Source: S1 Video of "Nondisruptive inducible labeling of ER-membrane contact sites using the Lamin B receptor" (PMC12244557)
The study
The authors use a chemical, rapamycin, to link two tagged proteins inside living human cells. One carries an FKBP tag and sits in the endoplasmic reticulum (ER); the other carries an FRB tag and sits on a partner membrane as an anchor. They test how different ER proteins behave when linked in this way.

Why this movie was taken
It follows one mitotic HCT116 cell in which the Lamin B receptor (LBR), an ER and inner nuclear envelope protein, is tagged with FKBP-GFP at its own gene (knock-in). The cell also expresses Stargazin-mCherry-FRB, an anchor at the plasma membrane. Rapamycin (200 nM) is added between the first and second frame. One greyscale panel is shown; the channel is not labelled, but it is most likely the GFP signal of LBR, probably in a single confocal slice. 272 frames, about 1.1 s apart (worked out from the clock), 00:00 to 05:00 (mm:ss). Scale bar 10 µm.

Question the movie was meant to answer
Does the distribution of tagged LBR change after rapamycin is added, and if so how, where and when?

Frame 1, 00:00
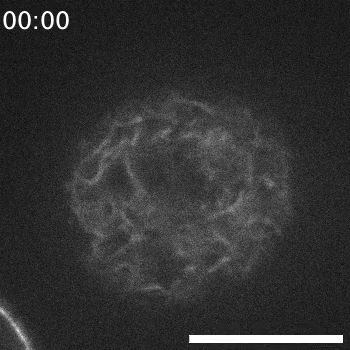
This rounded cell is in mitosis, when the nuclear envelope has come apart and its membrane proteins have drifted back into the ER. LBR shows this well: it spans the membrane several times, and in interphase its nucleoplasmic domain binds lamin B and chromatin-associated proteins, which holds it at the inner nuclear membrane. Mitotic phosphorylation is known to loosen those contacts, leaving LBR free to diffuse through the continuous ER. Here LBR-FKBP-GFP lies along curved strands and short sheet-like profiles across the cytoplasm, some running just beneath the cell edge, with no closed nuclear rim. The smooth, much brighter arc of the neighbouring cell is probably an interphase envelope, where the same protein is concentrated. The dimmer central region is probably the chromosome and spindle area, from which ER is largely excluded, though no DNA marker confirms this or the exact mitotic stage.

Rapamycin will bridge FKBP on LBR to FRB on Stargazin at the plasma membrane. LBR cannot leave its bilayer, so capture should occur only where ER comes close enough to the surface, with more LBR arriving by diffusion or ER movement. Before the drug, LBR forms no continuous bright line or discrete patches at the cell edge, so this is the untethered baseline.

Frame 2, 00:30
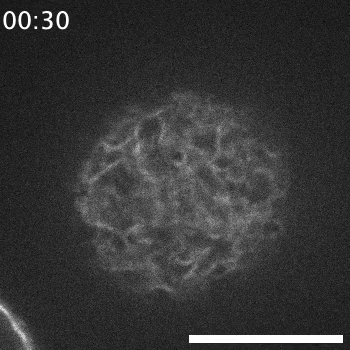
No more than thirty seconds after rapamycin, LBR is still spread through the mitotic ER and has not visibly been captured at the plasma membrane. The cell margin carries only the ends of ordinary ER strands, much like the short profile near the lower edge that was there before the drug, and no bright patches or continuous line have formed. Rapamycin must first enter the cell and bind both FKBP and FRB, and then LBR must meet the anchor where ER lies close to the surface, so a lag is expected; a few early bridges could be too sparse to see.

The ER strands themselves are arranged differently, and membrane now crosses the central area that earlier excluded it. The ER does move in mitosis, but the slightly smaller cell profile, about a tenth less in area, suggests that a different slice, above or below the chromosomes and spindle, is in focus after drug addition. This rearrangement is therefore not evidence of tethering.

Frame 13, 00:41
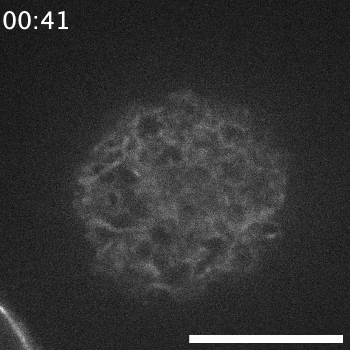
LBR is still distributed through a moving mitotic ER, with no convincing capture at the plasma membrane 41 s into the recording. ER strands bend, merge and vanish from the slice within seconds, especially in the lower cytoplasm, while the long strand running inward from the left margin stays recognisable throughout. Motor pulling, cytoplasmic flow and passive fluctuation could all contribute, along with membrane drifting through the slice. Such motion may therefore explain more of the rearrangement after drug addition than I allowed earlier.

These movements should repeatedly bring LBR close to the Stargazin anchor, yet the margin has gained no continuous line. A short, brighter profile has appeared near the lower right edge, which could be an early contact or simply an ER strand seen edge-on; only persistence and growth there would favour tethering. The internal strands look somewhat fainter, but without matching enrichment at the edge, this is more likely bleaching or focus than LBR leaving the interior.

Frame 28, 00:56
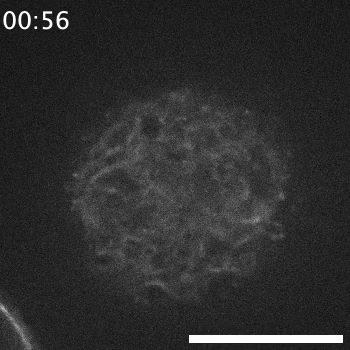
LBR may be starting to be caught at the cell surface, though most of it is still in the mitotic ER. Small spots now dot the margin on the left, right and upper right. The one at the right edge was faintly present at 00:41 and has stayed in nearly the same place, while ER strands inside the cell reshaped within seconds. Holding still at the surface is what a few rapamycin bridges to Stargazin would produce where ER touches the plasma membrane, but the spots are dim and could still be ER tips seen end-on.

The brighter profile near the lower right edge has shrunk to a faint loop with a spot rather than growing, which weakens it as an early contact. The curved strand in the lower left cytoplasm has also gone, probably through ER movement or drift out of the slice. The interior looks a little dimmer, but these few spots hold too little LBR to account for that, so bleaching or focus remains likelier.

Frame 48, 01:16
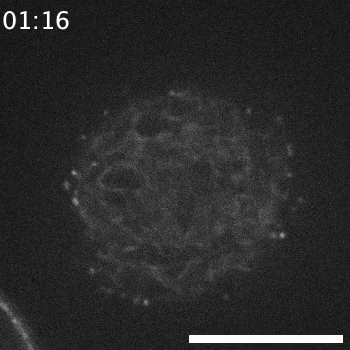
LBR is now being captured at the plasma membrane, at discrete points. Spots that were faint at 00:56 have brightened roughly in place on the left and upper right margins, and others have appeared around much of the cell edge, while the ER strands inside kept reshaping. Rapamycin bridges to Stargazin probably form first where ER touches the surface. Each such contact would then act as a diffusion trap, holding LBR that arrives through the continuous ER. Many spots sit just outside the main ER mass, as expected if contacts span a gap to the plasma membrane. Whether they use existing contacts or create new ones is unclear.

I was wrong to discount the lower right loop: its spot is now among the brightest, whereas the right-edge spot I favoured has faded. The interior is dimmer, but the neighbour's envelope also looks weaker, so bleaching or focus probably contributes alongside any depletion.

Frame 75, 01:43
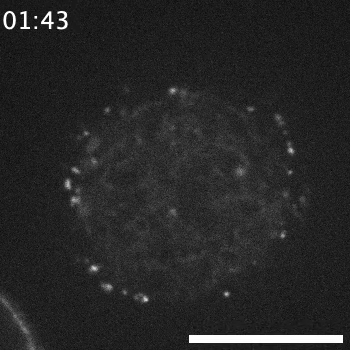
LBR is now accumulating at fixed points on the cell surface instead of spreading along it. Most spots at the left, upper right and lower left margins brightened steadily close to where they began, and clear gaps remain between them. Growth in place fits the diffusion trap: mobile LBR reaches each ER-plasma membrane contact through the continuous ER and is held by rapamycin bridges to Stargazin. The gaps probably mark membrane that ER does not approach closely enough. Capture is uneven, since the lower right spot, among the brightest at 01:16, has not kept pace.

The ER strands inside have faded while the margin gained, so depletion by the traps now looks more likely. The neighbour's envelope has dimmed only modestly, though bleaching and focus still contribute.

Two spots have also appeared deep in the cytoplasm, the right one first and the central one later. They may be ER captured on internal vesicles carrying Stargazin, but without the anchor channel this is a guess.

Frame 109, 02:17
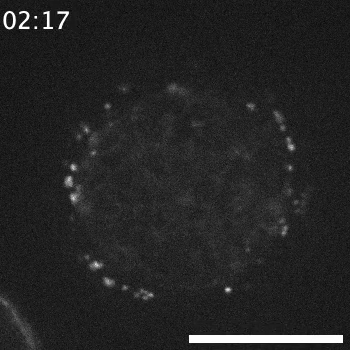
LBR is still loading onto the surface sites it already occupies, while the ER inside runs low on free LBR. Nearly every spot on the left, lower left and upper right margins has stayed at its site, and most are modestly brighter. Bleaching hides part of the gain: the neighbour's envelope has lost about a fifth of its signal since 01:43, so spots that still brighten must be taking up appreciably more LBR. As a share of all the cell's signal in the slice, captured LBR has grown roughly one and a half times. The internal ER strands have faded to a faint haze, somewhat faster than the envelope, as expected when a diffusion trap draws on a mobile pool that is shrinking but not yet spent.

Some sites are changing form: the bottom left contact has resolved into a ring-like cluster of small spots, and the lower right one into a short row. LBR is probably filling several neighbouring contacts, or ER is wrapping a fold of plasma membrane. Wide gaps remain, so captured LBR is not spreading along the surface.

The right internal spot moved, brightened briefly, then vanished, and the central one faded with only a faint return. Both may simply have left the slice, but they now give little support for stable capture on internal vesicles.

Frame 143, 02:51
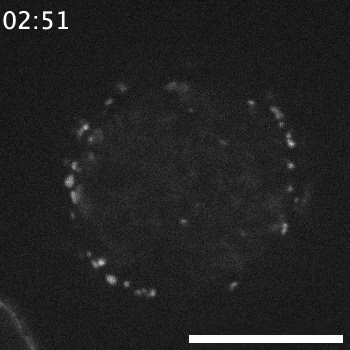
LBR stays held at its surface contacts and is still arriving there, although the contacts as a group look no brighter. The neighbour's envelope has lost about another quarter of its signal since 02:17, so contacts that only keep pace must be gaining enough LBR to offset bleaching. Captured LBR has risen by roughly a third as a share of the cell's signal. Nearly every site from 02:17 is still there, and the gaps between them remain open. The small right-edge contact that was blurred at 02:17 has sharpened and brightened. The upper and lower sites shifted slightly in the same direction, as contacts attached to the plasma membrane should when the rounded cell moves a little. The bottom left ring now looks like a row, and the lower right spot has dimmed and lengthened, so contacts still rearrange locally or tilt within the slice.

The internal ER is fainter still, with only brief short strands, fitting a depleted mobile pool plus bleaching.

I dismissed internal capture too readily: a compact spot sharpened near the cell centre around 02:23 and has persisted for about 30 s, wandering less than 1 µm while dimming lately. It could be ER held on a vesicle carrying Stargazin, or simply a small ER remnant.

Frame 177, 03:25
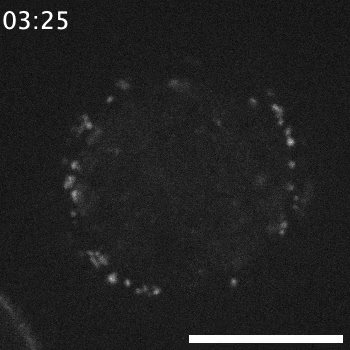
LBR capture has reached a near-plateau: the contacts hold what they have, and no new surface sites are clearly being added. Almost every spot from 02:51 is still at its site, with the same open gaps between them, so LBR held by rapamycin bridges has neither spread along the surface nor visibly returned to the ER. The spots are no brighter and some are dimmer. The neighbour's envelope has faded too, so bleaching probably now matches or exceeds any remaining loading.

The contacts still change shape. At the lower left, two bright spots gradually opened into a looser, roughly triangular cluster, while the upper left contact became more branched. Tethered ER may be rearranging against folded plasma membrane, or the patch may be tilting through the slice.

The central internal spot faded from about 03:02 and was gone from its place by 03:14, so my vesicle-capture idea is weaker again; it may have been an ER remnant or have left the slice.

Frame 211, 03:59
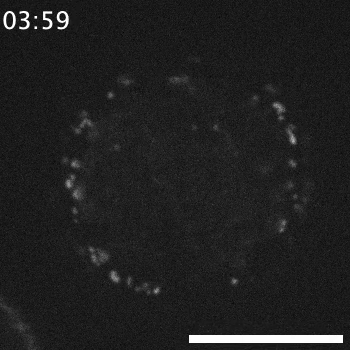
LBR remains locked at the same surface contacts, and the plateau holds: nearly every site from 03:25 is still recognisable, the gaps are open, and no new site has clearly formed. That more than half a minute brought neither spread nor visible return of LBR to the ER suggests that rapamycin bridging to Stargazin is stable on this timescale. The slight overall dimming matches the neighbour's envelope, so bleaching explains it better than release.

Within contacts, tethered ER still reshapes slowly. Two upper right spots have drawn together into a short bar, and the lower left cluster has become more ring-like. Neighbouring tethered patches may be shifting or joining, or folded membrane may be turning in the slice.

I was too quick to weaken internal capture: two faint spots, one in the upper cytoplasm and one nearer the left margin, persisted throughout, moving only about half a micron or less. They may be ER held on Stargazin-bearing vesicles, but ER remnants remain possible.

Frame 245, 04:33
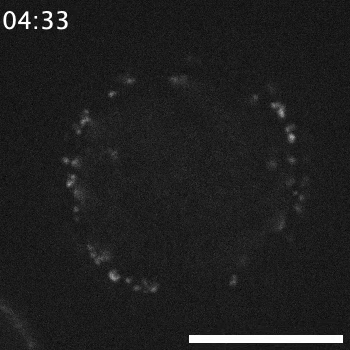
LBR remains held at the same surface contacts, and the plateau now extends past four and a half minutes. Nearly every site from 03:59 is still in place, the gaps between them stay open and no clear new site has formed, as expected if rapamycin bridges to Stargazin rarely let go. One lower right contact dimmed and blurred progressively from about 04:16; because neighbouring contacts kept their signal, local tilt or movement out of the slice is likelier than bleaching alone, though local release cannot be excluded.

Tethered ER keeps reshaping within its patches. The lower left ring has opened into a loose chain, and the upper right bar has separated into two spots, so the joining I suggested at 03:59 was not lasting.

Internal capture remains unproven: the upper cytoplasmic spot was gone by 04:05, whereas a faint one near the left margin recurs with about half a micron of drift. A diffuse spot inside the right margin sharpened, then dimmed, and could be tethered vesicles or ER remnants.

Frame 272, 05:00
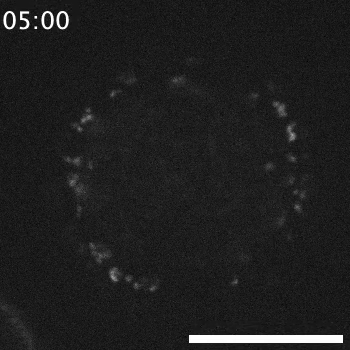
LBR ends the recording still trapped at the same scattered surface contacts. Over these last 27 s the sites stay in place, the gaps remain open and no clear new site forms, while the interior ER stays almost empty of signal. In this cell, then, rapamycin moved LBR from ER strands into discrete patches, mostly between about one and three minutes on the clock, and the patches then held. About half of the capture was reached near two minutes, judged by its share of the cell's remaining signal. Bleaching prevents a full accounting of how much LBR was captured.

Patches still remodel: at the lower left, a compact spot has opened into a crescent, and two upper right spots have merged into a curved bar. Tethered ER probably shifts against folded membrane, or tilts in the slice.

The left internal spot sharpened by 04:42, then was replaced by 04:47 by one about 1.3 µm nearer the margin, which lingered there and dimmed. If they are the same object, it is less confined than I described at 04:33 and may be a vesicle with attached ER, or a mobile ER fragment. The right internal spot persists; without the anchor channel, neither proves internal tethering.

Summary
In mitosis, LBR spreads through the continuous ER instead of staying at a nuclear envelope. At 00:00, before rapamycin, LBR-FKBP-GFP marks curved ER strands throughout the rounded cell and forms no discrete surface spots. The ER keeps remodelling after the drug, and faint marginal spots appear by about 00:56. They are clear by 01:16 and load in place while the internal strands fade to haze. Measured as a share of the cell's remaining signal, capture is about half complete near 02:00 and mostly complete by about 02:50, although bleaching makes the spots look level earlier. From about 03:25 to 05:00 most sites persist, dimming and changing shape, with wide gaps still open between them.

LBR stays in its bilayer, so rapamycin can bridge it to plasma-membrane Stargazin only where ER comes close to the surface. Each contact probably acts as a diffusion trap, holding LBR that arrives through the ER. Bleaching causes most of the overall fading: the neighbour's envelope loses about 85% of its signal after 00:30, and the whole mitotic cell loses nearly the same. Within that loss, signal shifts from strands to spots and the interior falls further than the envelope, which fits depletion of the mobile pool. Loss of LBR signal does not show that the ER itself has left; in the study's interphase cells with another plasma-membrane anchor (S3 Video), the ER marker Sec61β stays spread through the cytoplasm as LBR collects at the edge.

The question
Yes. Tagged LBR changes from a distributed ER pattern to discrete patches at the cell margin, mostly between about one and three minutes on the clock; the drug was added at an unknown moment in the first 30 s. The 00:00, 00:56, 02:17 and 02:51 frames show the change, and 03:25 and 05:00 show that the patches last. The movie answers how, where and when clearly for this cell at the level of pattern.

Alone, it leaves the cause and mechanism only partly answered, because it has no control, anchor channel or contact-site marker. Companion movies help. Interphase cells given rapamycin without an anchor form no row of surface spots, even as their signal dims (S2 Video). In another mitotic HCT116 cell, spots of the contact-site reporter MAPPER line the edge before rapamycin, and LBR then gathers at such spots (S4 Video). Use of existing contacts is therefore likely here too, but MAPPER is itself an artificial reporter that binds both membranes, and this cell did not carry it. Focus change and bleaching still prevent a reliable count of captured LBR.

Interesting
1. LBR patches neither fill the gaps, the widest about 5 to 6 µm, nor spread into a continuous rim by 05:00. Pre-existing contacts probably limit capture. Clustering of Stargazin is less likely, since it lines the surface continuously in the companion mitotic cell (S4 Video). I am confident of the pattern and moderately sure of this cause. Imaging Stargazin with an endogenous contact protein before and after rapamycin, then electron microscopy of the same sites, would test it.

2. Compact patches later become branched, ring-like or crescent-shaped, especially at the lower left. Tethered ER may rearrange against folded plasma membrane, or several contacts may move together. I am moderately sure of the shape changes, but tilt through the slice could mimic them. Fast volumetric super-resolution imaging with ER and plasma-membrane markers would separate these.

3. A few spots appear away from the margin, including one inside the right edge at 05:00. They may be ER held on Stargazin-bearing vesicles, ER remnants, or surface folds cut by the slice. Companion movies do not settle this: internal Stargazin spots are visible in a mitotic HeLa cell (S5 Video) but not obvious in the HCT116 cell (S4 Video). My confidence is low. Two-colour volume tracking with endosomal and ER markers, with and without rapamycin, would tell them apart.

